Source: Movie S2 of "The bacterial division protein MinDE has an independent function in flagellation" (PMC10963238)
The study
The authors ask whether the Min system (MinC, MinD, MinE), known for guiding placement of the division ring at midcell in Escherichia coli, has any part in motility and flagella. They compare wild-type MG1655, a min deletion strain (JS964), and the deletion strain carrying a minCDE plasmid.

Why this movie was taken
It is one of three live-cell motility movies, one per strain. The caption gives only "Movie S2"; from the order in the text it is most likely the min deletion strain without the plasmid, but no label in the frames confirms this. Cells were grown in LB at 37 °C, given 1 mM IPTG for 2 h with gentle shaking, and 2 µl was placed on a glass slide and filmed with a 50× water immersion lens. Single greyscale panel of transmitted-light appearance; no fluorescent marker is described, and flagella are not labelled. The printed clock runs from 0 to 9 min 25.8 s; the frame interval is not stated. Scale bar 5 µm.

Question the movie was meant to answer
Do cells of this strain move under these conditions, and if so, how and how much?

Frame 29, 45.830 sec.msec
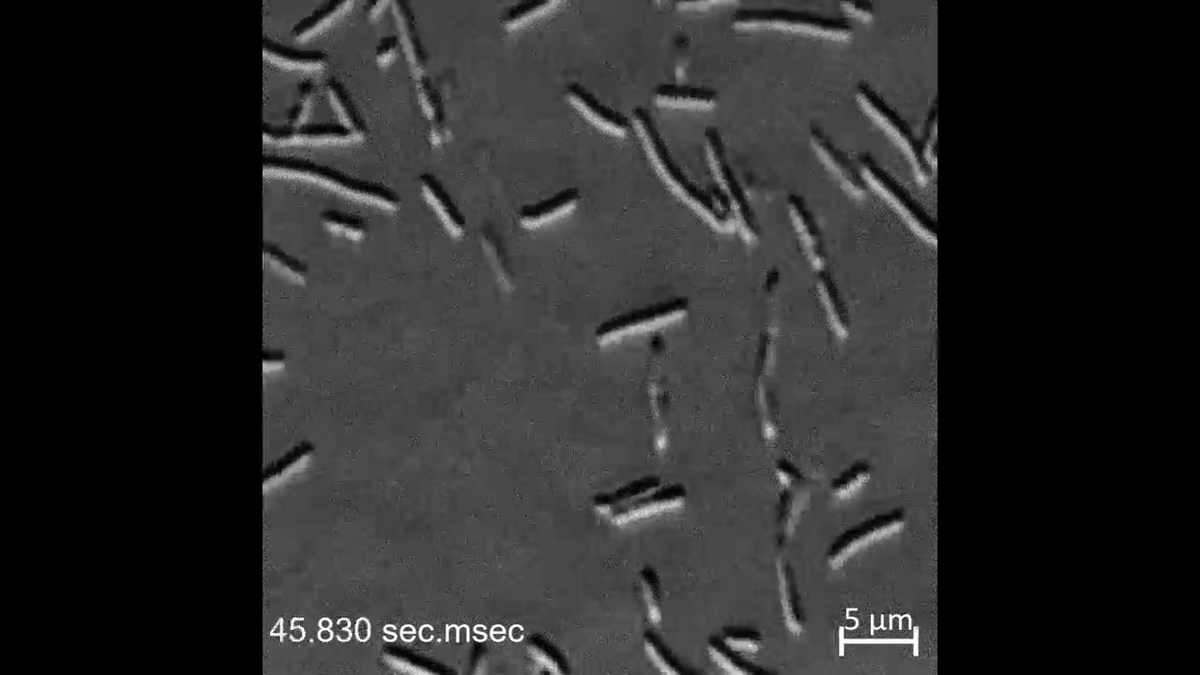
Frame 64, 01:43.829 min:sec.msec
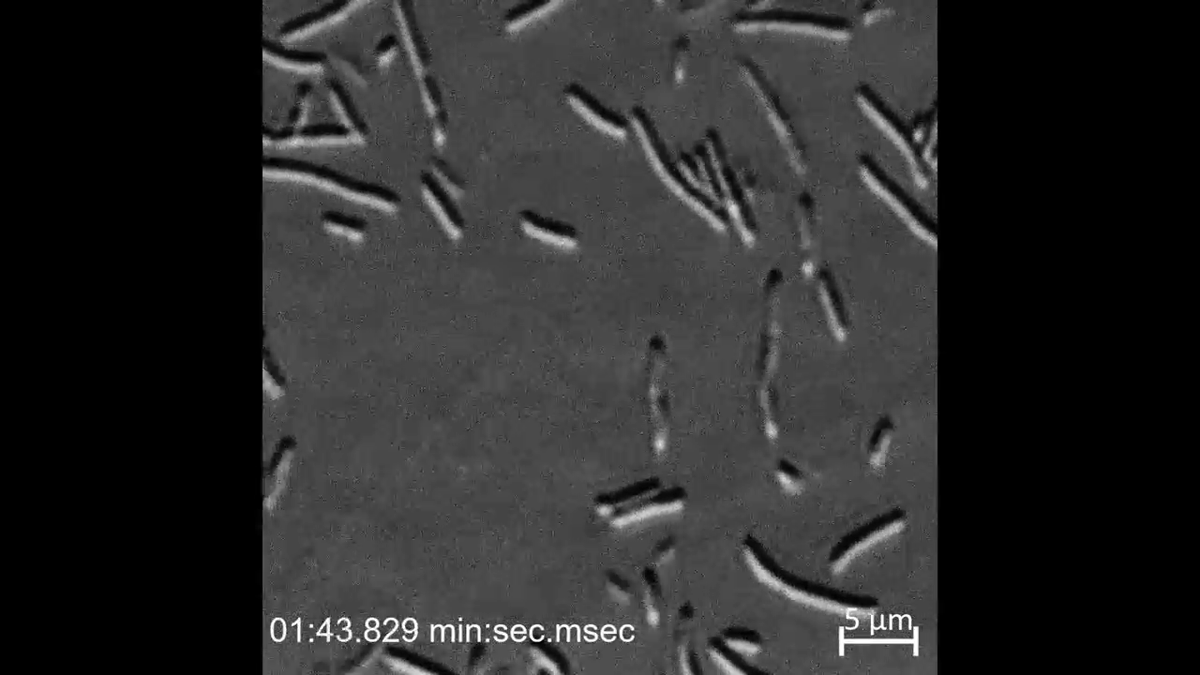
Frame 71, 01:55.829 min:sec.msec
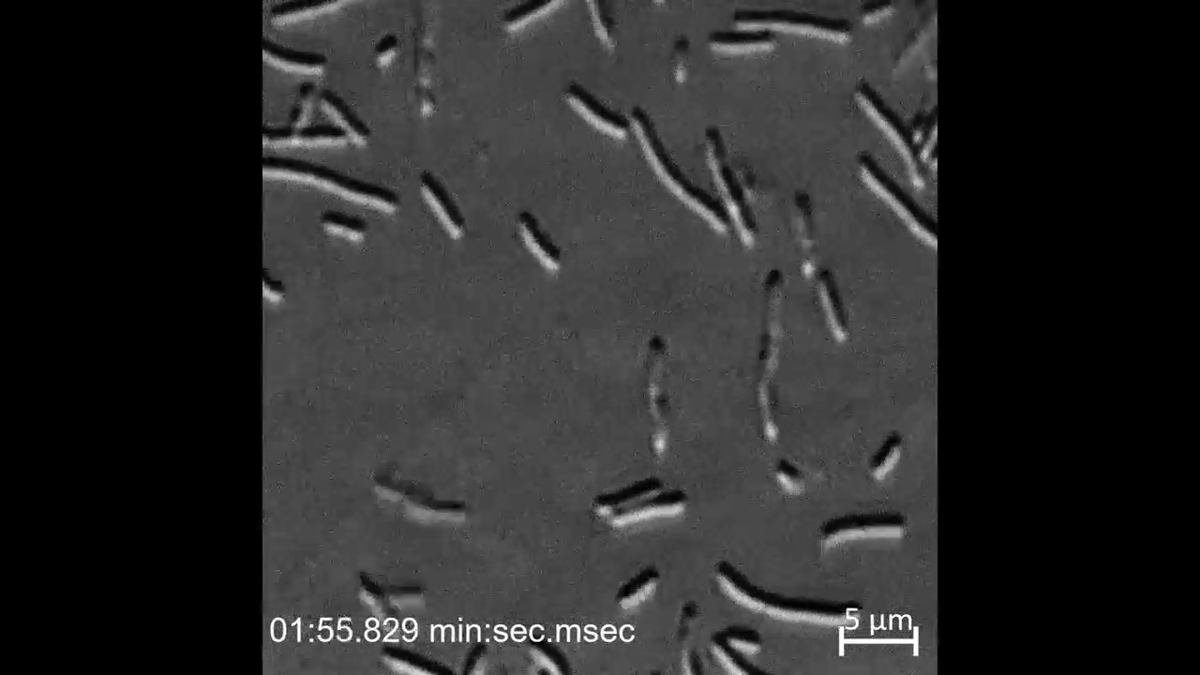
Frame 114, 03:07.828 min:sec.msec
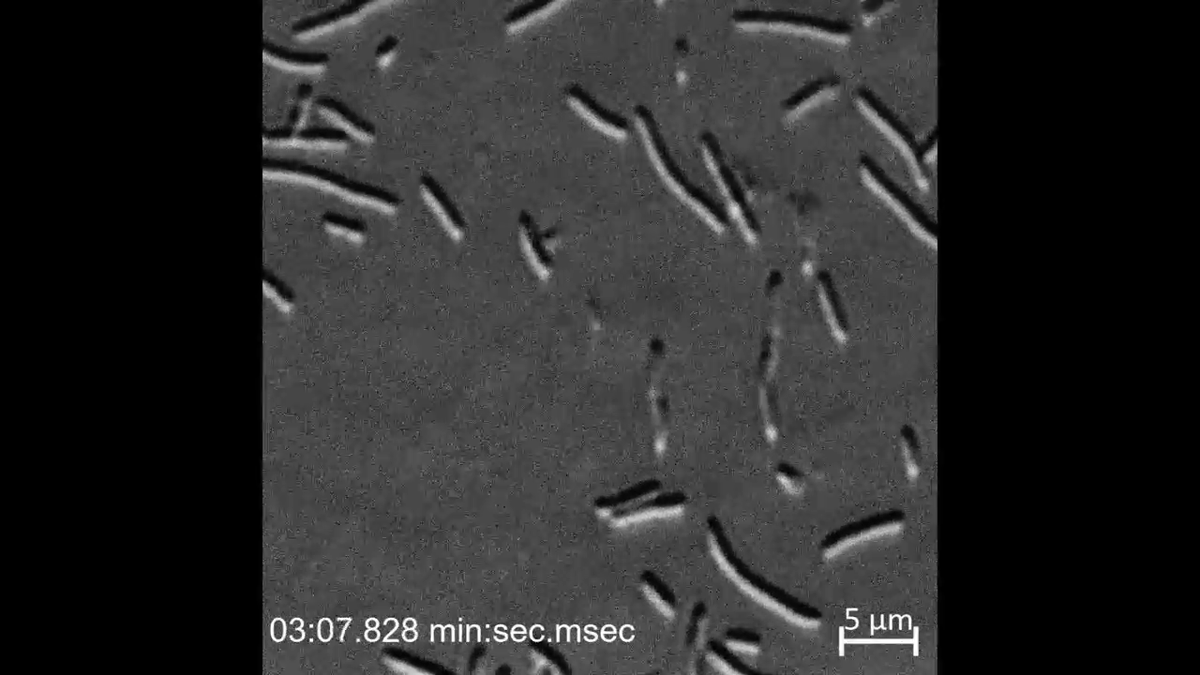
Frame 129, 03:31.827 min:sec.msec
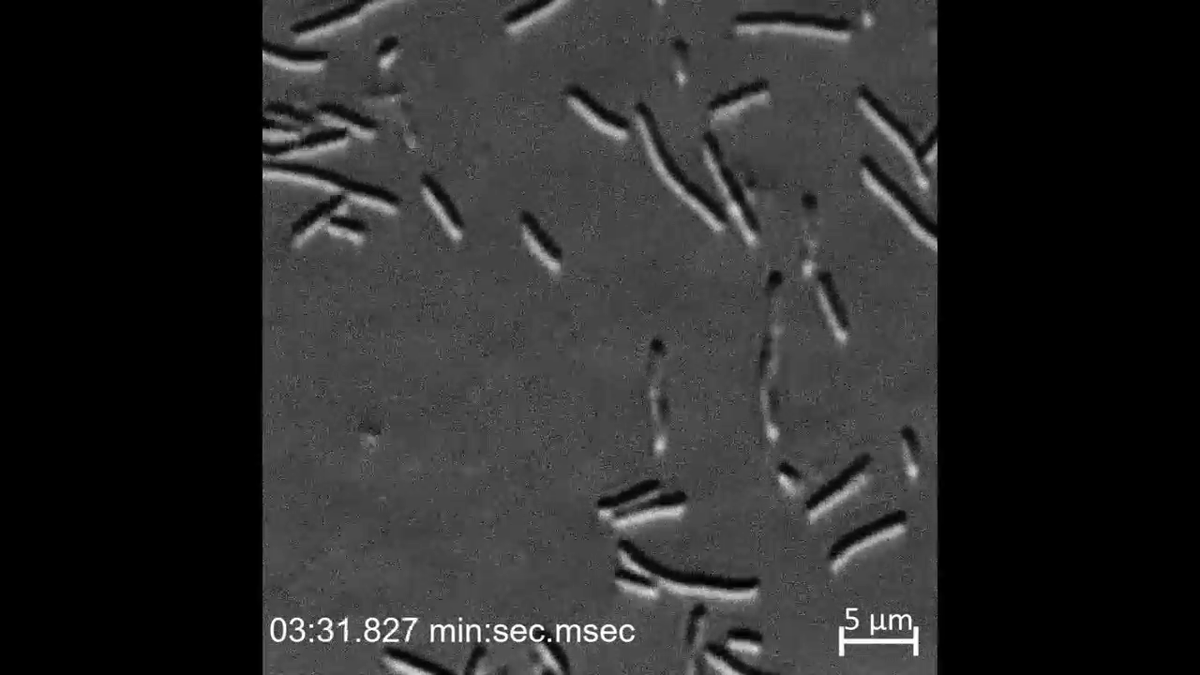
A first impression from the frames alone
Curved cells travel and swing without flipping their bend, so they seem to move without a lasting body roll. In the sampled frames the bent cell turns through a wide range of angles and travels several body lengths. Yet its bulge stays on the same side of the body: concave to the lower right at frames 30–39, upper right at 49–59, upward at 78–204, then bulging right at 224–297 and upper right by 302. In-plane rotation alone explains that series. The second curved cell (frames 305–331) and the pole-held rod (frames 1–341) also keep their sense. A freely swimming cell's body counter-rotates against its flagellar bundle, which would make a curved body show its mirror image. Inference: bursts along the glass are driven while the same side stays against the surface, so flagella push a body that cannot roll. That would make these movements different from free swimming and could explain their low speed and stop-start character. Possible contrast: a 10 µm cell is arched at frame 292 and a matching cell has the opposite bend at 297, which could be a roll in free swimming, a half turn, or a different cell.

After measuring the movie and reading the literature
One bent bacterium shuffles without visibly turning over
One bent E. coli cell (most likely from the strain lacking the Min system) shuffles and swings across glass for nine minutes with its bend on the same side in 237 of 242 measurable frames, as expected of a cell loosely stuck to the surface, although images 2 s apart cannot rule out complete rolls in between.

What cannot be tested comes first. The images are about 2 s apart, so complete rolls between them are invisible, and no flagella or non-motile control are shown, so the source of the push is unknown.

A swimming bacterium's body turns against its flagella, so a bent body should often show its mirror image. The first reader saw bent cells that did not, and proposed that flagella push a body that cannot roll.

For one cell the observation is well supported. An arc's mirror image equals the arc turned half-way round, so I fitted both the bend and its lopsidedness, whose handedness in-plane rotation cannot alter. The bend kept one sense in 237 of 242 usable frames, and the handedness in 226, while the cell turned about 260 degrees and ended 13.4 um away. Mirrored images reversed both measures in 13 of 13. Frames are not independent, so moves were counted: bend kept in 26 of 26, handedness in 24 of 26. Against this, handedness was kept in only 7 of the 9 moves above 2 um, and 3 of 14 frames in the main burst stretch (185-201) favour the other hand. The two failed moves share the same frames, and the original handedness returns by 193-201. Frames 1-6 and 276-299 were judged by eye.

The claim does not extend safely to curved cells in general. A second cell keeps its bend sense in 23 of 23 usable fits, but its handedness agrees in only 17 of 23. The short rod gave 12 usable fits, all one way. A fourth, weakly bent and cropped at the left edge, changes from concave up (4 frames) to concave down (5 frames) between 203 and 204; a half-turn in the plane would also explain it.

The simplest account is a loosely stuck cell that slips. About half of its 2-s steps are under 0.1 um and the fastest is 1.9 um/s. A stuck cell is not expected to roll. Six of nine larger moves run mainly along the body, and static cells stay in place, which suits self-propulsion without proving it; contacts, fluid motion and thermal swinging predict the same constant face.

The other two movies have no curved cells in the frames sampled. The passages read in the paper, Figs 1 and 2 and the supplement do not treat rolling. The nearest opened work shows jammed E. coli swung about a pinned head by their flagella, and non-rolling or tethered sperm that keep a face until release. What is left as new is a measured example in one bent E. coli filament: an ordinary consequence of adhesion, with a small chance of a slide-without-roll gait.

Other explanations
(1) Complete or half rolls between frames, with recapture on the same face. For: a free swimmer would turn many times in 2 s (established knowledge); handedness is least steady in 187-192. Against: handedness is back by 193-201 and bend sense is kept in 26/26 moves; but a preferred sticky face would predict that too. About 20%.
(2) Passive motion only: thermal swinging about a contact, collisions, fluid drift. For: neighbours touch the cell around 126-183; most frames are still. Against: 3-5 um moves in 2-4 s at 183-191, 6/9 larger moves axial, static cells in place. About 30% as main drive; predicts the same constant face.
(3) Fitting, hand-seeding or shading bias. Against: mirror control 13/13 reversed, and opposite signs are reported at 292 and for the edge cell. Remaining weakness: 42 of 284 images have no usable fit. About 5%.
(4) Arc symmetry: a roll can look like a half-turn in plane. Addressed only in the bent cell; not in the second cell (17/23) or the rod.
(5) The edge-cell change as an in-plane half-turn and not a roll: cannot be excluded.

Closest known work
Nearest opened: PMC7326100 (passages): jammed E. coli swarmers whose filaments roll to the side and push the body round a pinned head. Same: pinned body swung in plane. Differs: labelled flagella, agar, bend not used to read roll. Left as new: only the following of bend sense and handedness in one surface-held curved E. coli filament.
PMC4354980 (opened at passages): non-rolling sperm keep one face and circle; tethered sperm keep a face and release allows it to change. Same logic, different cell and propulsion.
PMC10866024 (opened at passages): bacterial bodies counter-rotate; supports the premise.
PMC8755817 (opened at passages): E. coli near-surface stops and transient adhesion; no roll in passages read.
PMC13554207 (opened at passages): curved V. cholerae in gels; no roll in passages read.
PMC4667638 (abstract only): sperm 'slither' near a surface without continuous head rotation.
8 searches of titles and abstracts; absence is not proof of novelty.

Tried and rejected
Bend sign alone as a roll test: a symmetric arc's mirror image equals a half-turn; asymmetry used instead. Margins between two sign starts: starts converge; replaced by sign-constrained fits. Automatic tracks in 7-46, 184-201, 280-298: captured by neighbours; reseeded or dropped. Fits of 17, 18, 27-29, several in 40-54, and 276-299: poor; by eye only. Most short-rod fits: locked on the scale bar, background or bent cell. A chance estimate of 1/32 in my first draft: withdrawn, because the number of independent bursts was not counted; replaced by the event count. 'All clear frames': narrowed to counts. 292-versus-297 as a roll: undecided.

